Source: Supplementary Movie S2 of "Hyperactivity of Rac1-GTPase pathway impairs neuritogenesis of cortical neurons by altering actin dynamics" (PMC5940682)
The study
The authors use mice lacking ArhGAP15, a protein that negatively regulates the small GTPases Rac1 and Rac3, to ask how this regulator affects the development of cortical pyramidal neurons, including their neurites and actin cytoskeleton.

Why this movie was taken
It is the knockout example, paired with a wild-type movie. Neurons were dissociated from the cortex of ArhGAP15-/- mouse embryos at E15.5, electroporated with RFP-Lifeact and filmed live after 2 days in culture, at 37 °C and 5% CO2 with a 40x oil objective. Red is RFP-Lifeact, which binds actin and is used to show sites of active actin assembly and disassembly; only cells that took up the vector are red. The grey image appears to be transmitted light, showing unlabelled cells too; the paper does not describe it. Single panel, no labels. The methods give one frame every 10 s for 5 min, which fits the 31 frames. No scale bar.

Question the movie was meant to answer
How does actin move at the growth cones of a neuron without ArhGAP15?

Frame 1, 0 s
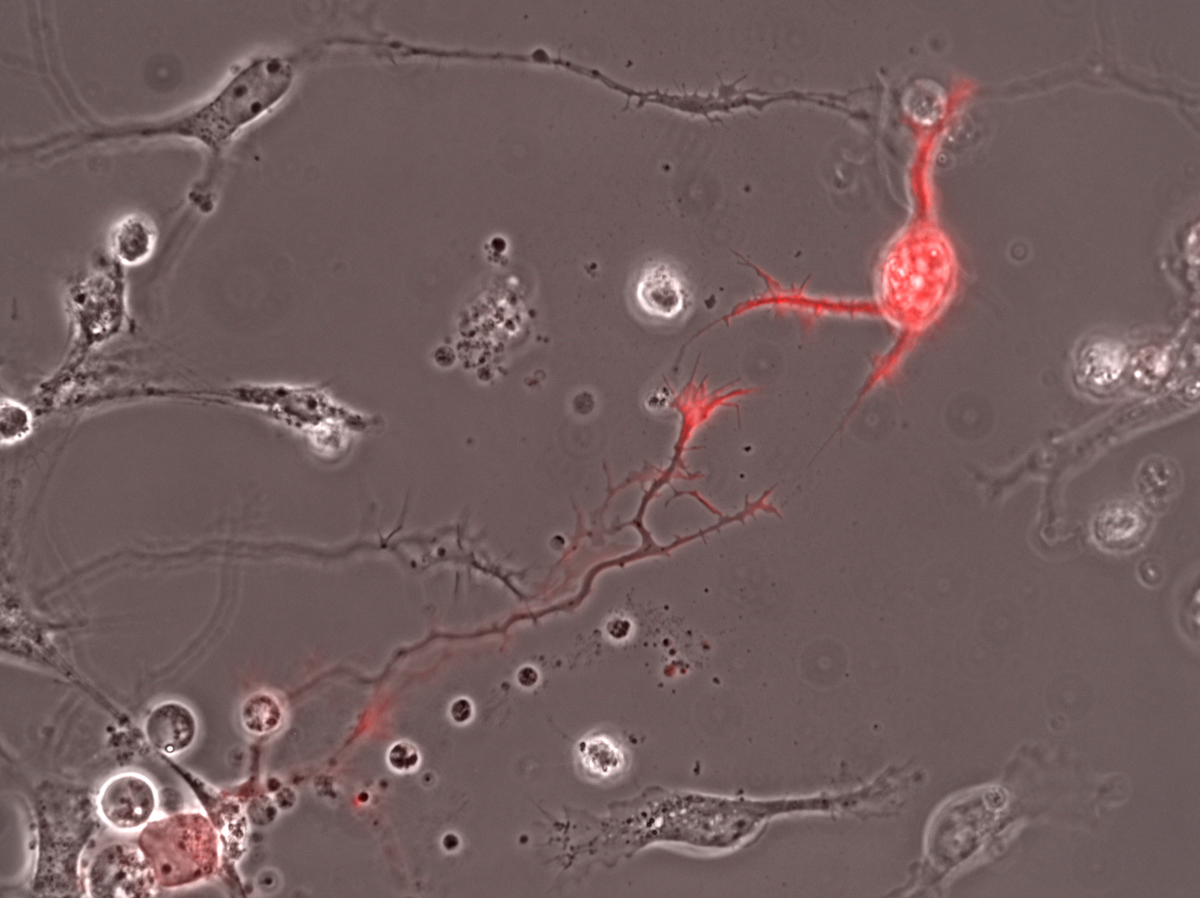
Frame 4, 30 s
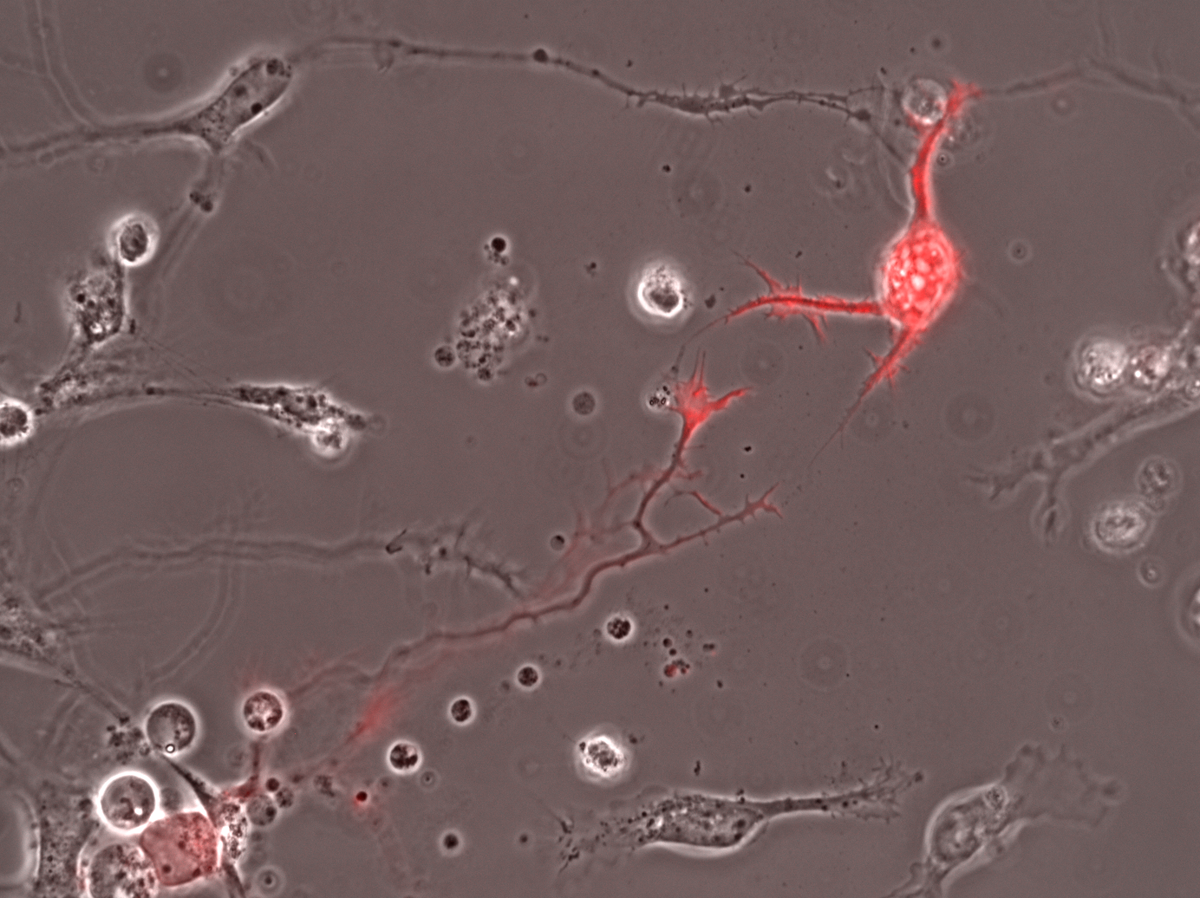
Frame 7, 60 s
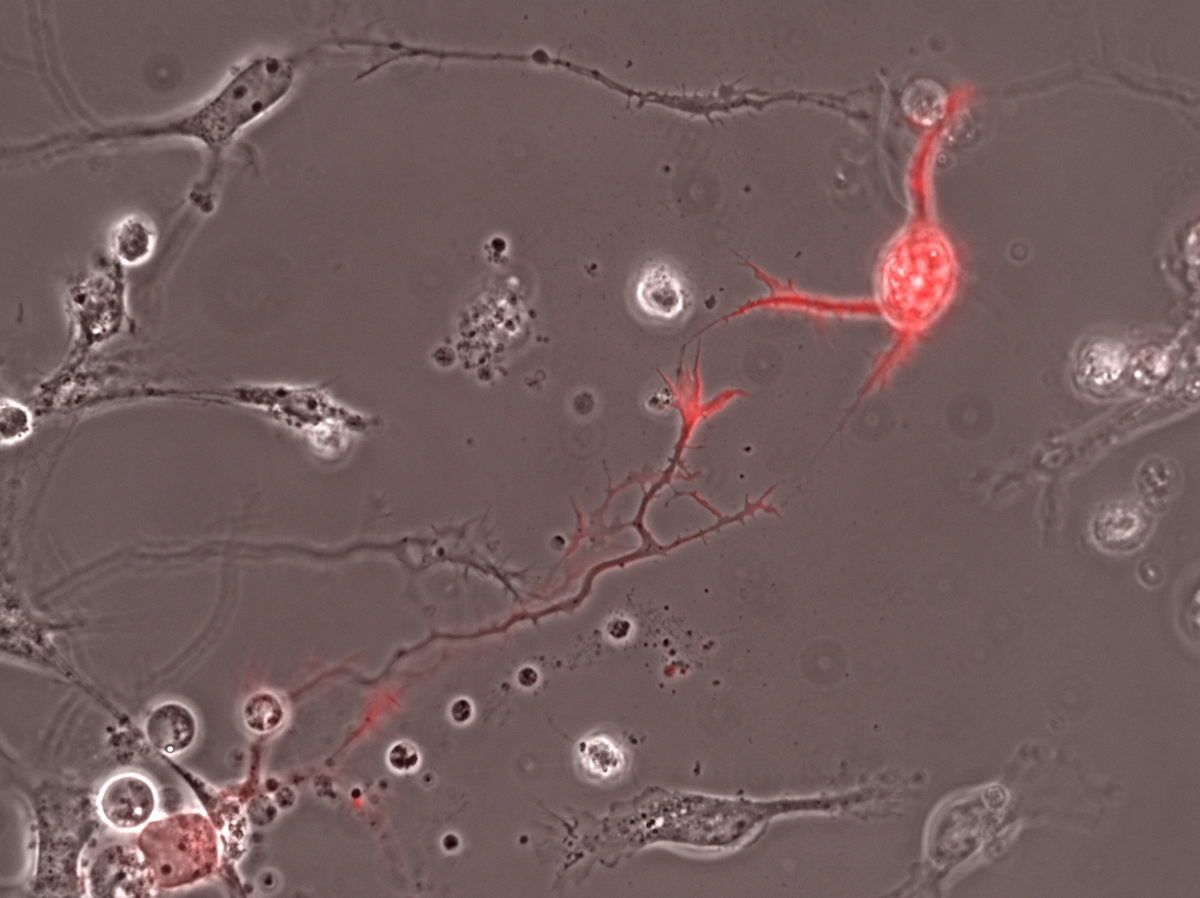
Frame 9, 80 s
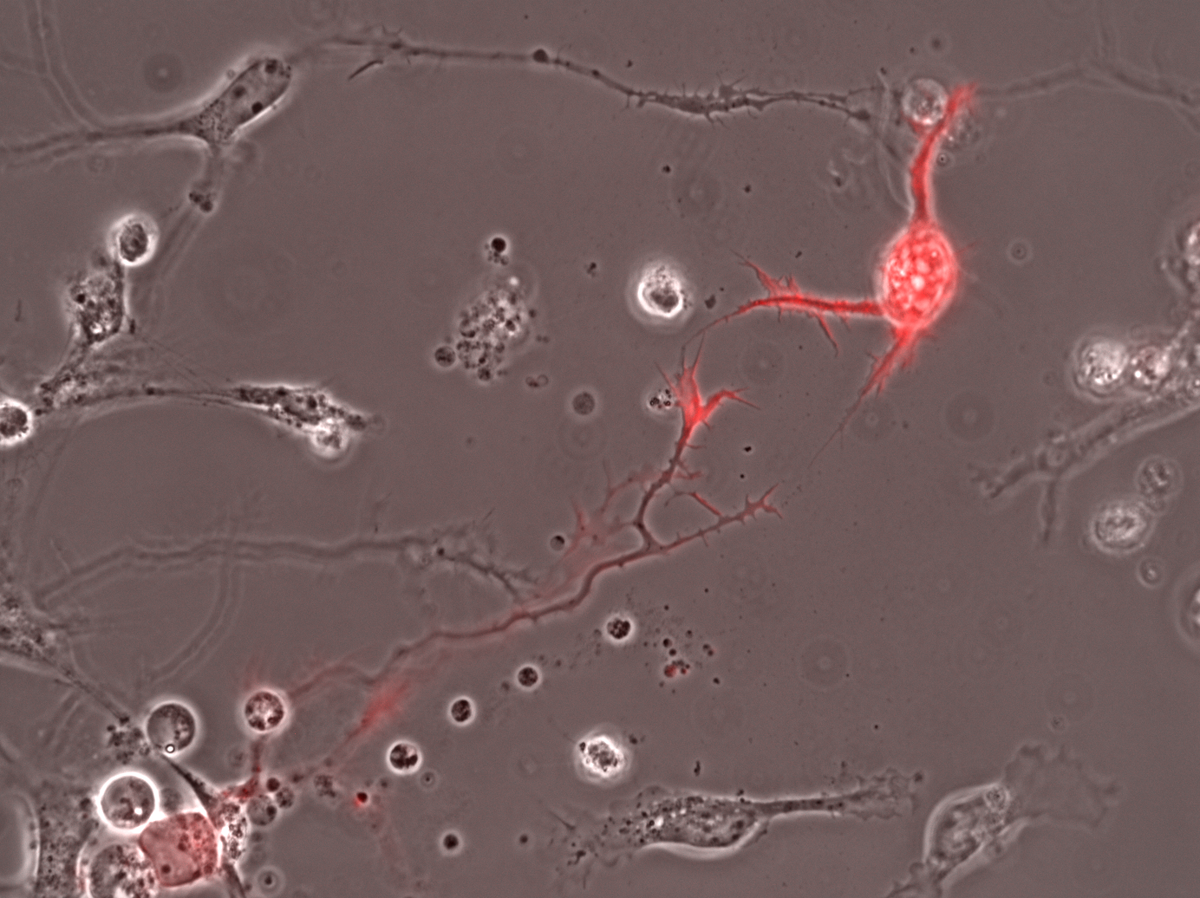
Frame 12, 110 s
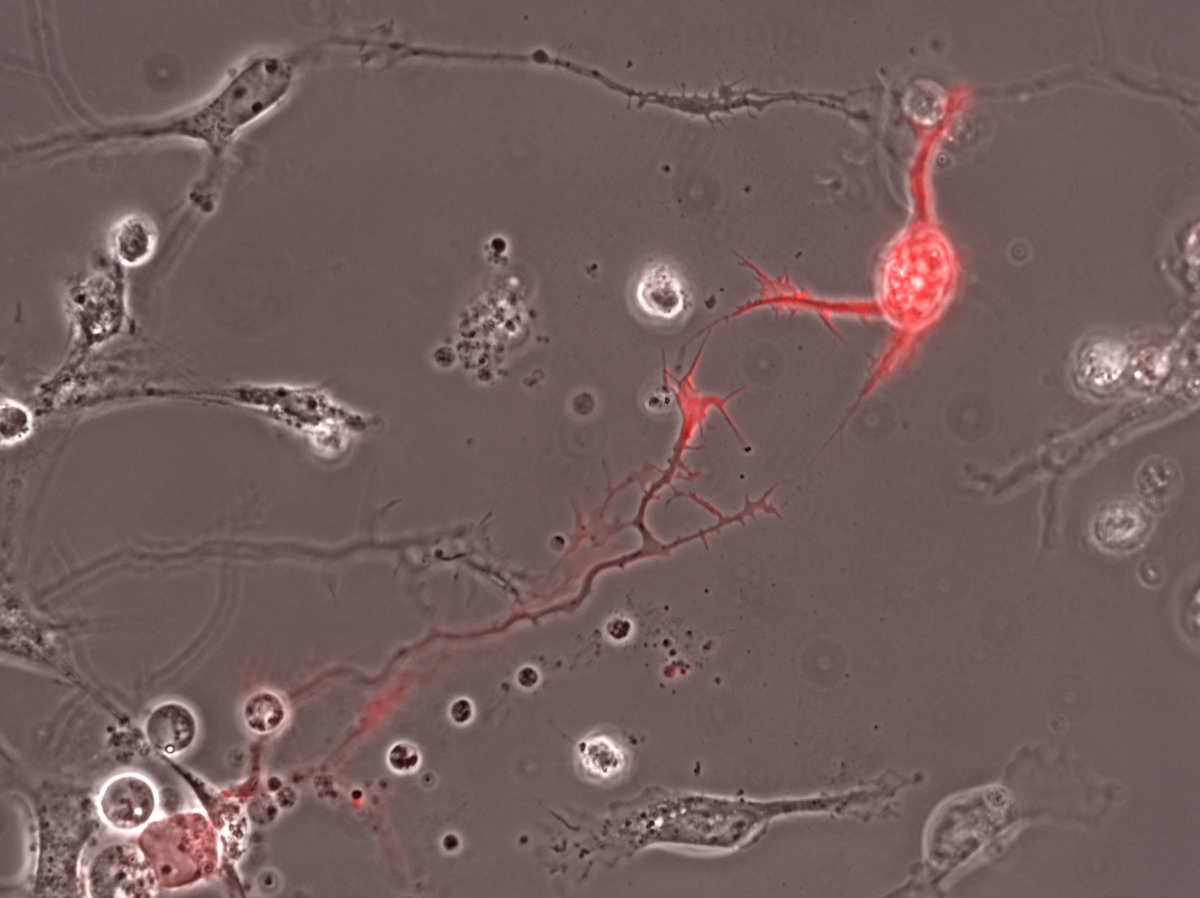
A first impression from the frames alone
A Lifeact-rich swelling moves away from the soma while the main growth cone makes no net advance. Seen: a diffuse, streak-like Lifeact swelling shifts away from the dim soma by more than half the width of the bright soma over 5 min. It becomes more compact and shows filopodia and a forward arm from about 260 s. Known: actin waves, which are growth-cone-like structures, travel along neurites in other young neurons and depend on actin turnover and Rho GTPases. Inference: this is either such a wave or a second growth cone crawling along the long neurite. Either way it is the clearest net actin displacement in the field, and it lies away from the cone the movie was taken for. If it is a wave, its frequency or speed could be sensitive to Rac regulation, which the growth-cone question would miss.

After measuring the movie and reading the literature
Actin swelling advances; growth cone stalls
In one mutant neuron culture, one actin-rich swelling moved about half a cell-body width away from a cell body in five minutes while the filmed growth cone did not advance; it could be a second growth cone or a travelling actin wave, both well known, and the movie cannot tell which.

What cannot be settled comes first. The swelling is either a second growth cone (the motile tip of a growing neurite) or an actin wave (a similar-looking swelling travelling along a neurite already built). The deciding test is whether a shaft exists ahead of it or is left behind it. The swelling is long and moves only half a cell-body width, so almost no stretch of path is seen first ahead and later behind (front never below 79 px, rear never above 84 px). The movie has no volume or microtubule marker.

The movement itself is seen in 1 of 1 such swelling in the mutant movie. It shifts 44-49 px away from the dim soma, about half the width of the bright soma (88 px), while drift is at most half a pixel and a fixed red spot moves 1.7 px. Rear, centre and front all advance. It goes in steps, with a withdrawal at 120-150 s. The cone for which the movie was taken makes no net advance and its area falls. Two details of the first reading fail: area does not shrink, and the forward arm is faintly present from frame 1 and only brightens.

I lean slightly to a growth cone (about 50%) over a wave (about 42%). In phase contrast a strong line lies behind the swelling (25-31 grey levels early on), little is seen just ahead of its front (0.3-4.4), and a line strengthens in the zone near its rear (7-11 to 15-20). Against this, a faint strand lies further ahead in both channels from frame 1; part of that strand, never reached by the body, darkens too (7-10 to 12-16); one section hardly changes; and late frames are sharper. Speed does not decide: without a scale bar, assumed soma sizes give 1.1-1.6 um/min, near or somewhat below published waves.

The one wild-type movie shows no outward-moving swelling on a neurite, though actin there moves too. One movie per genotype says nothing about Rac control, and cause and mechanism are untested.

The paper measures actin movement within growth cones and does not report this event. Both readings are ordinary. Lifeact waves are described in mouse cortical neurons of the same age, and waves depend on Rac1. What remains new is at most one unquantified example in an ArhGAP15-null culture. The clearest net advance measured here is not at the cone the movie was made to show.

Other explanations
1) Anterograde actin wave on an existing neurite, about 42%. For: growth-cone-like shape, outward travel, a strand ahead in both channels from frame 1, speed near or somewhat below the published 2-3 um/min (scale assumed). A flared wave can hide or thin the shaft line inside itself. Against: almost no line in the 10-20 px just ahead of the front early on, and a strand ahead much fainter than the shaft behind. Not excluded.
2) Lateral zippering, lamella or branch-point movement on the long neurite, about 6%. For: it ends where the strand meets that neurite. Against: front and rear move along one axis.
3) Drift, focus or exposure artefact, about 2%. Against: drift at most 0.5 px and fixed objects stay put. Focus does vary between frames (main neurite depth 21-32), which affects the phase test but not a 44 px shift.
4) A consequence of ArhGAP15 loss: untested; 1 event, 1 movie per genotype.

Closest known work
Nearest: PMC13538037 (opened): mouse cortical neurons, actin waves with Lifeact in culture and E15.5 slices, photoactivated Rac1; says nascent axons no longer receive waves while minor neurites do. Same cell type, age and marker. Differs: no ArhGAP15 mutant, waves followed from the soma.
PMC5741660 (opened): Lifeact waves in rat hippocampal neurons at 1-2 DIV, growth-cone-like, mainly anterograde, 2-3 um/min; Rac1 inhibitor cuts frequency by 75% and speed by 50%. Differs: Rac inhibition, not excess.
PMC4805541 (opened): waves about 2 um/min that widen the shaft; cites cortical slices.
PMC5372798 (opened): calls waves generic for hippocampal and cortical neurons.
PMC3737352 (opened): mouse hippocampal Lifeact waves, 6-8 um/min.
PMC5054378, PMC9774038 (opened): ArhGAP15 loss; the searched passages contain no actin-wave data.
Left as new: at most one unquantified example in an ArhGAP15-null culture, if it is a wave.

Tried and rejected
Straight kymograph lost the swelling late because the path bends; replaced by a curved path. First control boxes for main cone and soma were misplaced; redone, earlier values discarded. Fine blob tracker (sigma 7) lost the swelling; a coarser one holds it. Comparing shaft behind with strand far ahead was ambiguous. The before/after test first seemed to favour a growth cone; a frame-by-frame check with the edges marked showed that the tested zone lay inside the swelling at the start and that strand ahead also darkened, so I withdrew it as decisive. The statement that the WT 59 px hit was only a swap is also corrected: one 20 px step is swap-like, the rest is gradual.

